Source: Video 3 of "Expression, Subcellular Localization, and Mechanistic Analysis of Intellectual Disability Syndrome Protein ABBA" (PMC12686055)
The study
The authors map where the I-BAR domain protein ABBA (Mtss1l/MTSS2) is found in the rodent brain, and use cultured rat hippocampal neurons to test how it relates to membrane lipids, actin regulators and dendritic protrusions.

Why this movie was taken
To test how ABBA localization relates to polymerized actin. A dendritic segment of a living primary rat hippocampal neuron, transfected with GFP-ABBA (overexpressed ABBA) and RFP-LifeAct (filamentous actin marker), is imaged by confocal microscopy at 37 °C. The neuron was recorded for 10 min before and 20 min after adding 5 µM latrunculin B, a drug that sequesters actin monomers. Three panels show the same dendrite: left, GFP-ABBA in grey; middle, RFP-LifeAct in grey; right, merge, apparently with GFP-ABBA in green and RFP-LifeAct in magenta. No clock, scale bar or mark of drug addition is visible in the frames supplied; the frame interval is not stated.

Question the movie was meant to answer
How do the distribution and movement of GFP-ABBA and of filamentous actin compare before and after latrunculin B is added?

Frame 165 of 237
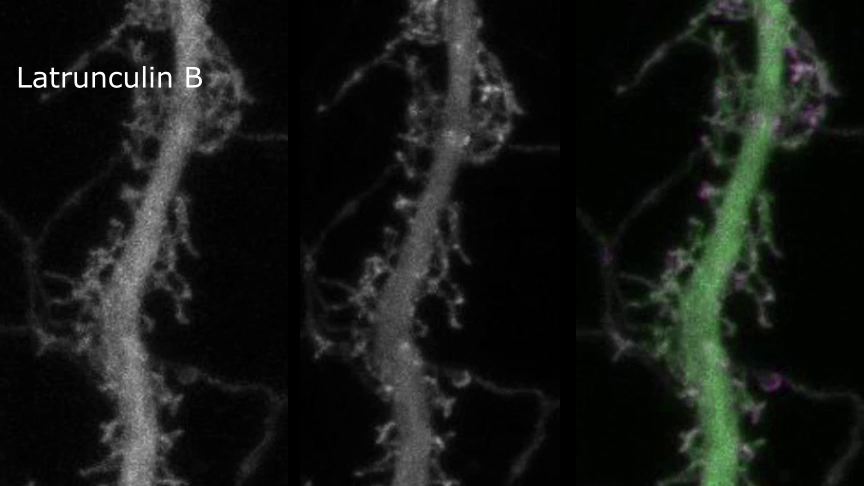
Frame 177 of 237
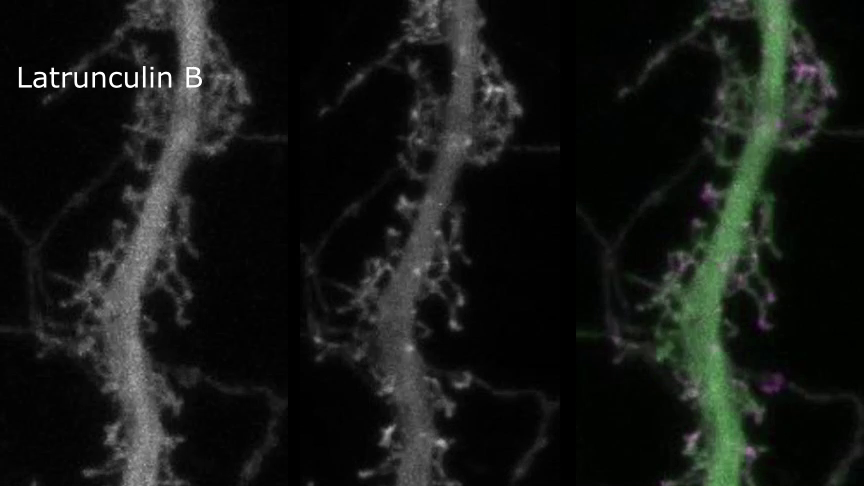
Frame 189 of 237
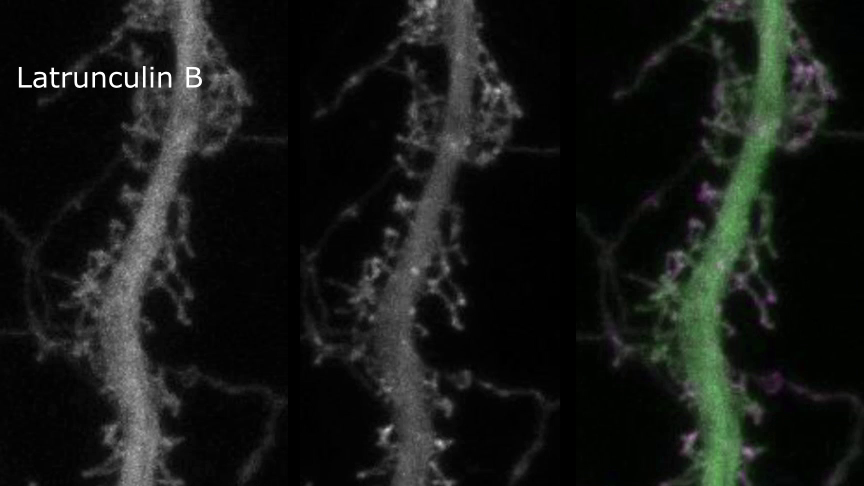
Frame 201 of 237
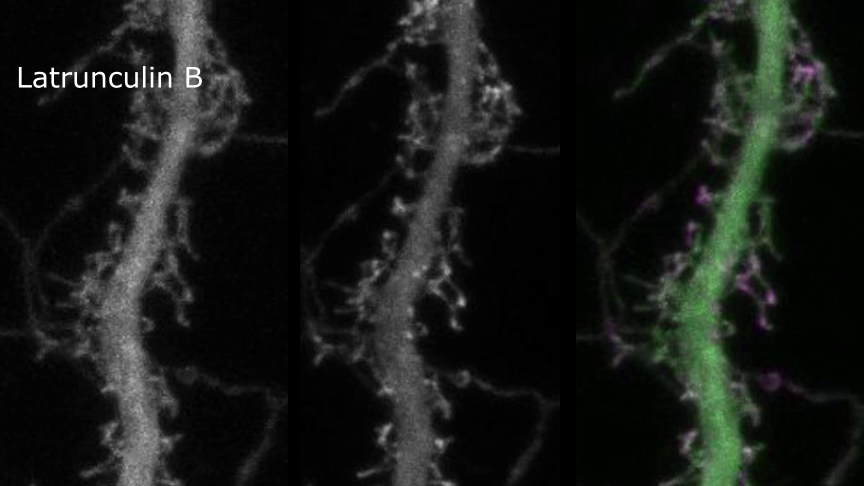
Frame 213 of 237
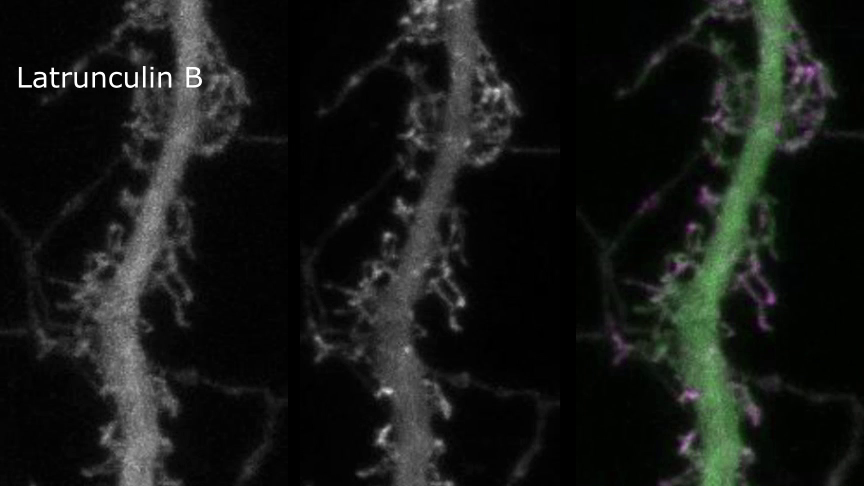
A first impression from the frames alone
LifeAct returns at tips, bends and branch points while the label stays on and movement does not resume. Seen: LifeAct re-brightens as compact foci at the base, bend and tip of the hook, at the ends of stubs on both sides of the lower shaft, and along the thin upper process. The sites are separate and outlines hardly move. Inference: recovery in several neurites argues against a purely local focus effect. Actin could be thickening in resistant bundles, contracting into clumps, or slowly reassembling as drug activity fades. The preference for ends and bends suggests that nucleators, cappers or crosslinkers remain there, much as a spine head holds actin. ABBA stays more even, so it does not simply recruit the returning actin.

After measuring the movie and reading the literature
Actin signal slowly creeps back despite the drug
In one nerve cell branch, minutes after an actin-dissolving drug strips the actin signal from its fine processes, the signal partly returns in scattered spots, on average more at forks, while the processes stay nearly still; the same laboratory had already reported such a slow return.

No test that could settle the cause was possible: the files contain no late drug re-addition, washout, vehicle control or neutral volume marker, and neither other movie contains drug. Everything measured is one dendrite of one cell.

Latrunculin B strips the filamentous-actin marker from this dendrite's fine processes and nearly stops their movement. The marker then partly returns while movement does not. After registration on ABBA, LifeAct in the processes reaches a floor near frame 164 and climbs 19% by the end, while shaft, background, ABBA and ABBA sharpness stay level. A display, focus or bleaching change therefore does not explain it. In 36 of 42 foci, chosen on some frames and measured on others, LifeAct gains on ABBA by over 10%. Late ABBA images stay as alike as just after drug, though slow settling continues.

The geography is only partly as first described. The gain is patchy: 27 of 36 blocks rise, 4 clearly fall. Forks gain more than matched points on average, in 33 of 46 cases, and the excess survives resampling over spatial blocks (+8.1, 3.2 to 13.3). Measured as LifeAct/ABBA it barely clears zero, it is small in one region, and it was not clear by mid-period. Tips (26 of 43 gain) and bends (17 skeleton points) show no dependable preference. The thin upper process barely brightens.

Partial reassembly of actin is my preferred reading; waning drug activity is a possible, untested reason. Evidence against is real: ABBA also rises in 17 of 42 foci, rising and falling foci balance 36 to 34 from the middle to the end of the drug period, and LifeAct and ABBA changes correlate at 0.48. Contraction or thickening must contribute in places and could be the main cause. Retained nucleators, cappers or crosslinkers are conjecture. Level ABBA speaks against newly arriving ABBA, not against ABBA already present.

In the source paper, Fig. 5g plots the five-cell LifeAct mean dipping to about 0.46 and drifting to about 0.54, read by eye with wide error bars; the text read does not comment. Supplementary Figs 1-4 and the blot PDF hold nothing on latrunculin. The same laboratory's Gas7 paper, with the same marker, drug, dose and cell type, states that LifeAct clusters were "slowly recovering during 30 min follow-up imaging". The return is therefore already known. Only the average fork excess in one dendrite remains, a modest lead.

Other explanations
Contraction or clumping of surviving filaments: about 20% as main cause. For: slow slumping, ABBA up in 17 of 42 foci, falling foci beside rising ones. Against: total protrusion signal up 19%, though probe from a soluble pool or maximum-projection effects are not excluded.
Local thickening or overlap in projection: about 12%. For: r 0.48; forks are places of overlap; fork LifeAct/ABBA excess barely clears zero. Against: foci ratio up about 1.5-fold; ABBA shows no clear fork excess (+1.3, -1.7 to 4.7). ABBA is not a neutral volume marker.
LifeAct redistribution without more filament: about 5%; shaft pool does not visibly fall, but LifeAct binds monomer too (established knowledge).
Focus, bleaching or display scaling: about 3%; shaft, background and ABBA sharpness are flat and bleaching goes the wrong way.

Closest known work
Nearest: PMC10114493 (Gas7, same laboratory; opened). Same cell type, RFP-LifeAct, 5 uM latrunculin B, cluster-area assay; six cells in the Gas7 plot and the "same analysis" for LifeAct. States the LifeAct loss "was reversible as RFP-LifeAct marked F-actin clusters were slowly recovering during 30 min follow-up imaging", Gas7 clusters maintained. Differs: Gas7 not ABBA, 3-min frames, no tip/bend/fork analysis in the passages read; its Fig. 5F image was not viewed. Left as new: only the fork excess in one dendrite.
PMC4514647 (opened): spine width returns after latrunculin B washout; needs washout, measures shape.
PMC3031527 (opened): slow spine actin loss over hours, resisted by a spectrin domain; no return.
PMC12686055 (source, opened): plots a small rise without comment in the text read.
PMC5107894 (opened): no latrunculin passage found. PMC3899004 (not opened): drebrin-bound stable spine actin, lead only.

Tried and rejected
First registration attempt returned nothing; redone. Tip preference: conflicting first results (p 0.118, 0.78), one brightness-matched test p 0.146, 3 of 9 masks below 0.05, block interval includes zero: not supported. Bend preference: tested, not supported, only 17 skeleton points. Strong fork p values assumed independence; block resampling widened them and left the ratio measure marginal. Return at the brightest earlier sites: correlations 0.11 pre-drug, 0.16 first post-drug image, 0.09 floor, so not a scaled copy of what remained. Focus, scaling, bleaching rejected. Searches on drug decay, resistant actin and foci gave nothing closer than the Gas7 paper (found).

